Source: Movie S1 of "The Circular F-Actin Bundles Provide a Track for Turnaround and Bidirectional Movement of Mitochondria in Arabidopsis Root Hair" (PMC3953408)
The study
The authors image living root hairs of Arabidopsis thaliana seedlings by confocal microscopy to examine how filamentous (F-) actin is arranged, particularly in the apical and sub-apical regions, where earlier reports disagree, and how this arrangement relates to organelle movement.

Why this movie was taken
It is the live time-lapse part of the description of actin in root hairs. It shows one growing root hair of a seedling stably expressing 35S::GFP-ABD2-GFP, a fusion of GFP with an actin-binding domain that labels F-actin (green). There is one panel, one channel and no drug treatment. It was taken on a spinning-disc confocal microscope (488 nm excitation). Scale bar 5 µm. No clock is printed; the text cites the movie with a figure whose frames are 2.64 s apart, but the interval of the movie itself is not stated. Most time series in the paper are single optical slices; whether this one is a slice or a projection is not stated for the file.

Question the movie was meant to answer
How are F-actin bundles arranged in a growing root hair, and does their arrangement or position change over time?

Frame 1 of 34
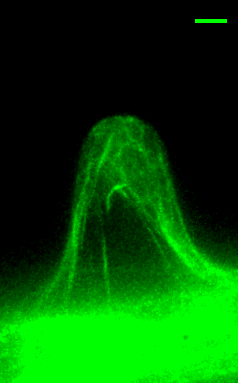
A root hair is a tubular outgrowth of a single root epidermal cell, the trichoblast, and it lengthens only at its tip. In root hairs generally, myosins carry organelles along F-actin bundles in the shank, and vesicles leave these tracks near the apex to deliver membrane and wall material. Apical actin is usually finer and turns over quickly, but how far bundles extend into the tip is disputed. GFP-ABD2-GFP binds F-actin, so this movie asks where bundles lie in a growing hair and whether they rearrange.

This hair is young: a short, broad-based dome, roughly 30 µm long, still tapering out of its mother cell, whose saturated signal hides any actin there. Long bundles run lengthwise in the cytoplasm along both flanks, and one reaches to within a few micrometres of the apex. The dome itself holds fine, short, variously oriented filaments in a diffuse haze, which may include unbound probe. The dark central region is probably the vacuole, with cytoplasm filling the hair above it. A hooked bundle arches over its upper end, and a thin strand below may lie in a transvacuolar strand or in cytoplasm pressed against the vacuole. One frame cannot show growth or turnover.

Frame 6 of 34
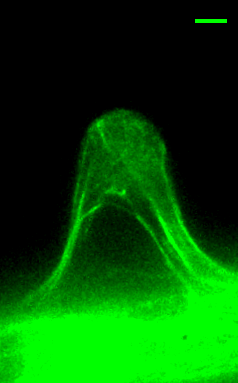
The hair is elongating while it remodels its actin. Its apex advances steadily, by about 1 µm over the interval, relative to the nearly stationary mother cell, as expected when vesicles keep adding wall and membrane at the tip. At the roughly 1-2 µm/min common for Arabidopsis hairs, that would take longer than five 2.64-s steps, so this movie's interval is probably longer.

The flanks keep lengthwise bundles, but individual bundles do not hold their positions. The hook gives way to a changing, angled arch along the upper edge of the presumed vacuole, joined to the left-flank bundle, while the thin strand below fades within a few frames. In the dome, the bundle that nearly reached the apex is lost from view, and an oblique filament later appears from a bright spot at the left shoulder. Sliding by myosin, cytoplasmic streaming, severing and repolymerisation could each contribute; in a thin optical slice, movement out of focus could also mimic loss.

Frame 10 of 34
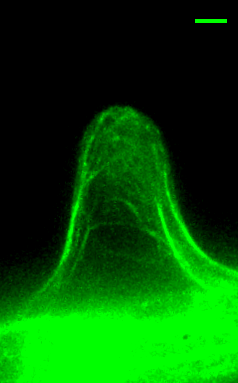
The hair keeps growing, its apex advancing roughly another 0.5 µm, while bundles re-enter the apical dome. On the left flank a long bundle first straightens toward the shoulder, and by now a bundle follows the cortex around it to within about 1-2 µm of the apex. The earlier oblique filament and a brief subapical bright spot do not last, so reaching the tip seems to be episodic rather than a fixed limit. Growth from the shank, lateral bundling of fine filaments or drift into the focal plane could each explain it.

The flanks change more slowly: the paired bundles on the right persist. Above the vacuole, the arch resolves into two that move apart: over the last two steps the upper one sinks about 1 µm and the lower one about 2 µm toward the base, while a bright stretch appears successively farther down the right slope of the upper one before dimming. Sliding, turnover along each arch, or a shifting vacuole surface could do this. By now both arches are faint and cross a dark zone that reaches higher on the left. The presumed vacuole is therefore perhaps not one smooth body but lobed, with actin in thin cytoplasm between lobes; a single channel cannot confirm this.

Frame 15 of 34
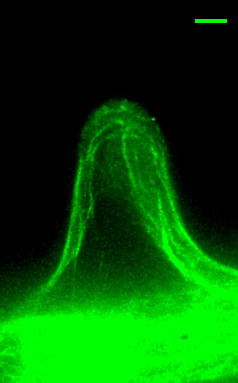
The hair, its apex about another 1 µm farther out, now carries bundles right through the apical dome before they draw back from it. The left-flank bundle and its right-hand counterpart first form a continuous arch about 2 µm below the apex; the left bundle then reaches to within roughly 1 µm of it. By the end the arches lie some 3-5 µm below, leaving short filaments and spots above. Bundles can therefore enter a growing tip, but they do not stay.

Meanwhile a thin oblique bundle appears between the left shoulder and the right flank, and its upper end shifts rightward step by step. That suggests sideways displacement, though successive filaments could look similar. The older arches disappear as a dark zone extends toward the tip and cytoplasm gathers on the right. A vacuolar lobe is probably pushing forward, with the oblique bundle in cytoplasm along its edge; streaming or a focal shift could contribute. The bundles along both flanks persist.

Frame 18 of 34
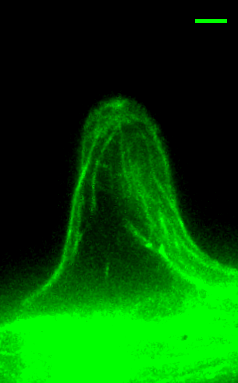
The hair reorganises its actin within a few frames as its apex advances about 0.5 µm. On the left, a flank bundle again runs up around the shoulder and meets an arch about 3 µm below the apex, then diverges into finer filaments inside the dome. This recurrence supports repeated, short-lived entry of bundles into the tip. The arch links both flanks, while a brighter patch of fine actin remains at the apex.

The oblique bundle loses its sharp outline as several thinner, roughly parallel strands appear in the cytoplasm beside it, so it may be splitting, or neighbouring filaments may be entering focus. Lower on the right, a branch about 5 µm long appears to peel into the dark zone; its free end then stays put as the branch brightens and the adjoining thick bundle dims. Debundling, or a bundle dragged by myosin or streaming along the presumed vacuole's surface, could explain this. Bright spots at its base may be crossings, or bundles turning along the viewing axis.

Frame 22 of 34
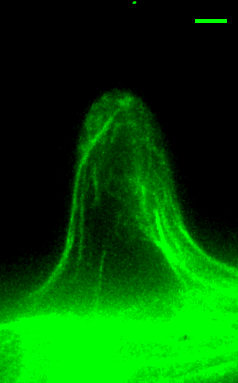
The hair renews its actin connection to the tip while its apex advances about another 1 µm. The dome first carries several fine filaments and an arch, which blur into haze. Within a single frame step, one strong bundle then leaves the left cortex at the shoulder and crosses obliquely to an actin-rich patch about 2 µm below the apex. This supports repeated bundle entry, but such a sudden appearance could reflect lateral bundling, displacement of the flank bundle or entry into focus, besides elongation.

Lower on the right, the branch along the presumed vacuole fades while a steeper, neighbouring segment becomes bright and thick, ending bluntly. Filaments may be coalescing there, alongside a filament already visible earlier. Cytoplasm briefly fans into the dark zone, then draws back toward the right flank, probably as the vacuole's surface shifts or streaming redistributes it. The thin strand near the base reappears over a longer length, whereas the flank bundles persist: tracks in the shank outlast individual tip connections.

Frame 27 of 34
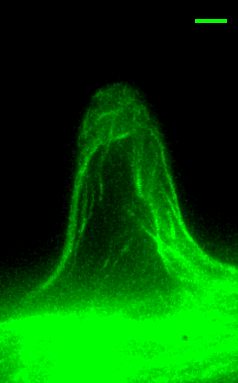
The hair clears its strongest tip connection by moving it backward as the apex gains about another 1 µm. The oblique bundle first spans the dome to the right shoulder, forming a continuous arch about 3 µm below the apex. The arch then flattens and retreats at each step, dimming on the way, until a strand in its place lies about 8 µm below. Tip growth accounts for only a small part of this gap, and the ordered retreat favours displacement over disassembly in place. The arch also borders the dark zone, so the vacuole's front is probably receding, as cytoplasm with fine, variously oriented filaments fills the enlarged dome. Actin may pull or merely be carried; successive filaments could mimic the motion.

On the right, a lengthwise strand briefly links the flank to the arch, then fragments, while the cortical bundle sharpens toward the shoulder. The blunt segment gives way to a branching junction, and short oblique strands replace the thin basal one. The flank bundles persist, although finer strands splay from the left one.

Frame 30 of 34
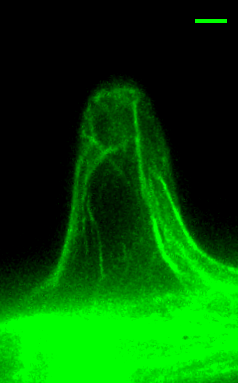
The hair reconnects its shank to the tip from the opposite flank as its apex advances about another 0.5 µm. The bundle along the right side of the presumed vacuole first brightens and straightens, then reaches a fine actin band beneath the apex, within about 3-4 µm of the tip. It holds there for two frames, so tip entry is not confined to the left. Its upper part follows a faint strand already present, so lateral bundling or focal shift could contribute besides elongation.

Meanwhile, the outer right bundle loses its link to the shoulder, its upper end receding by about 2-3 µm per step. Shortening, backward sliding or tilting out of focus would each fit.

The arch retreats once more, then stalls about 11 µm below the apex, suggesting that the vacuole's front has paused. Fine actin thins in the dome's interior, leaving a darker rounded area that may hold an organelle or excluded cytoplasm. The right-hand branching junction resolves into a smooth bundle, while a thin strand extends down from the left flank.

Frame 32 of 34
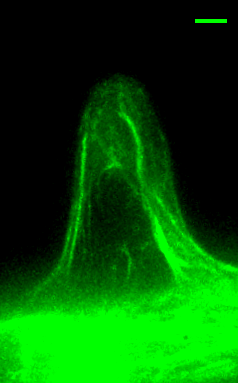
The hair loosens its right-hand tip connection soon after making it, as the apex gains less than about 1 µm. The bundle beside the presumed vacuole bows and its upper end curls toward the midline, its bright part now ending some 5-6 µm below the apex, with only a faint filament beyond. The subapical actin band breaks up into haze. Bending without loss of the lower bundle suggests that streaming or myosin pulling displaces it, though the end may also depolymerise or leave focus.

The arch resumes its retreat, its distance from the apex growing by about 2 µm in the first step and 1 µm in the second, to about 14 µm, so the earlier stall was only a brief pause. Its left limb fades while the left-flank bundle sharpens into a straight cable, doubled lower down; the limb's filaments may have joined it. On the right, the inner bundle thickens near the base as the outer one dims and recedes again, perhaps through coalescence or a focal shift. Shank bundles thus persist, but are remodelled.

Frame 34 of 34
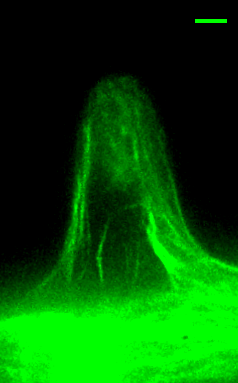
The hair dismantles its right-hand tip connection, with little measurable apical advance over these two steps. The bundle beside the presumed vacuole loses its curled end, retreating about 2 µm in the first step, and then dims into a short segment separated from the thick basal bundle. That basal part stays bright but bends, so severing, local unbundling or tilting out of focus could explain the gap.

The arch breaks up as the edge of cytoplasm withdraws to about 17 µm below the apex, probably because the vacuole's front is still receding. A beaded filament crosses the dome for one frame, while the left cable separates into several strands. Near the base, a kinked strand about 10 µm long appears in one step, perhaps by entering focus.

Across the movie, lengthwise bundles persist in the shank but shift, split and merge, and they repeatedly enter the growing tip without staying. The movie cannot separate actin assembly from transport, or show which organelles use these tracks.

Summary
A root hair lengthens at its tip, where vesicles fuse; in root hairs generally, myosins carry organelles along F-actin bundles in the shank. No clock is printed, so times are frame numbers. From frame 1 to 34 the hair's apex advances about 6 µm from a nearly stationary mother cell, while the lower flanks keep their width and the dome narrows (about 13 to 11 µm wide, measured 5 µm below the apex), as expected if a broad young hair grows only near its tip, although a focal shift could add to the narrowing. Lengthwise bundles persist along both flanks but shift, split and merge. The dome mostly holds fine filaments and haze, yet bundles enter it repeatedly: around the left shoulder by frame 10, in arches at frames 12-18, obliquely at frame 22, and along the right side of the presumed vacuole at frame 30. Each connection is displaced or fades within a few frames. The cytoplasm behind the apex changes depth both ways. Its lower edge starts about 13-15 µm from the tip, a dim zone then pushes up to within about 6 µm by frames 23-24, and the edge retreats to about 17 µm by frame 34, probably because the vacuole's front advances and then recedes. Assembly, bundling, myosin pulling and streaming could all contribute.

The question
The movie answers partly. It clearly shows mainly longitudinal bundles in the shank, joined at times by arches and oblique bundles nearer the tip (frames 1, 10, 22, 30). It also clearly shows that their arrangement changes: the left flank's oblique tip connection at frame 22 is gone by frame 30, when a right-hand bundle nears the tip, and that bundle has shrunk to a short segment by frame 34. Bundles can come within 1-3 µm of a growing apex, but only transiently. How they move is unresolved, because focal shifts could mimic gain or loss, the interval is unstated, and this is one hair. The probe is a further limit: in tobacco pollen tubes a related single-tag FABD2 marker promotes bundling and generally misses tip actin [PMC5540898].

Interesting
1. The presumed vacuole's front approaches the tip (frames 10-23), then recedes while the tip advances (frames 23-34), and an arched bundle retreats with it. Actin may help position the vacuole, or may be carried by it; in other root hairs, latrunculin B lets vacuoles enter the tip [PMC3792037]. I am fairly sure of the retreat, less of the vacuole, because the zone nearest the tip is dim rather than fully dark. Test: image a tonoplast marker with F-actin in z-stacks, then apply low-dose latrunculin B.

2. The hair's apex keeps advancing as tip connections come and go, so growth may not need continuous bundles; fine apical actin or stored vesicles could suffice. Elsewhere, bundles protrude to the tip when growth stops [PMC8364238]; here brief entry does not stop it. Confidence is low, since small growth pulses would be missed. Test: correlate timed growth rate with bundle-tip distance in many hairs, adding a vesicle marker such as RabA4b, although its short-term fluctuations did not track growth oscillations in one study [PMC3792037].

3. Tip connections use both flanks: the left at frames 10, 13 and 22, both in the arch at frame 12, and the right alone at frame 30. Streaming lanes may switch sides, but so few events could be chance or focus. Test: track organelles and actin in fast volumes, comparing wild type with myosin XI mutants; in xik hairs, wave-like sideways shifts of actin cables are already reduced [PMC3792037].

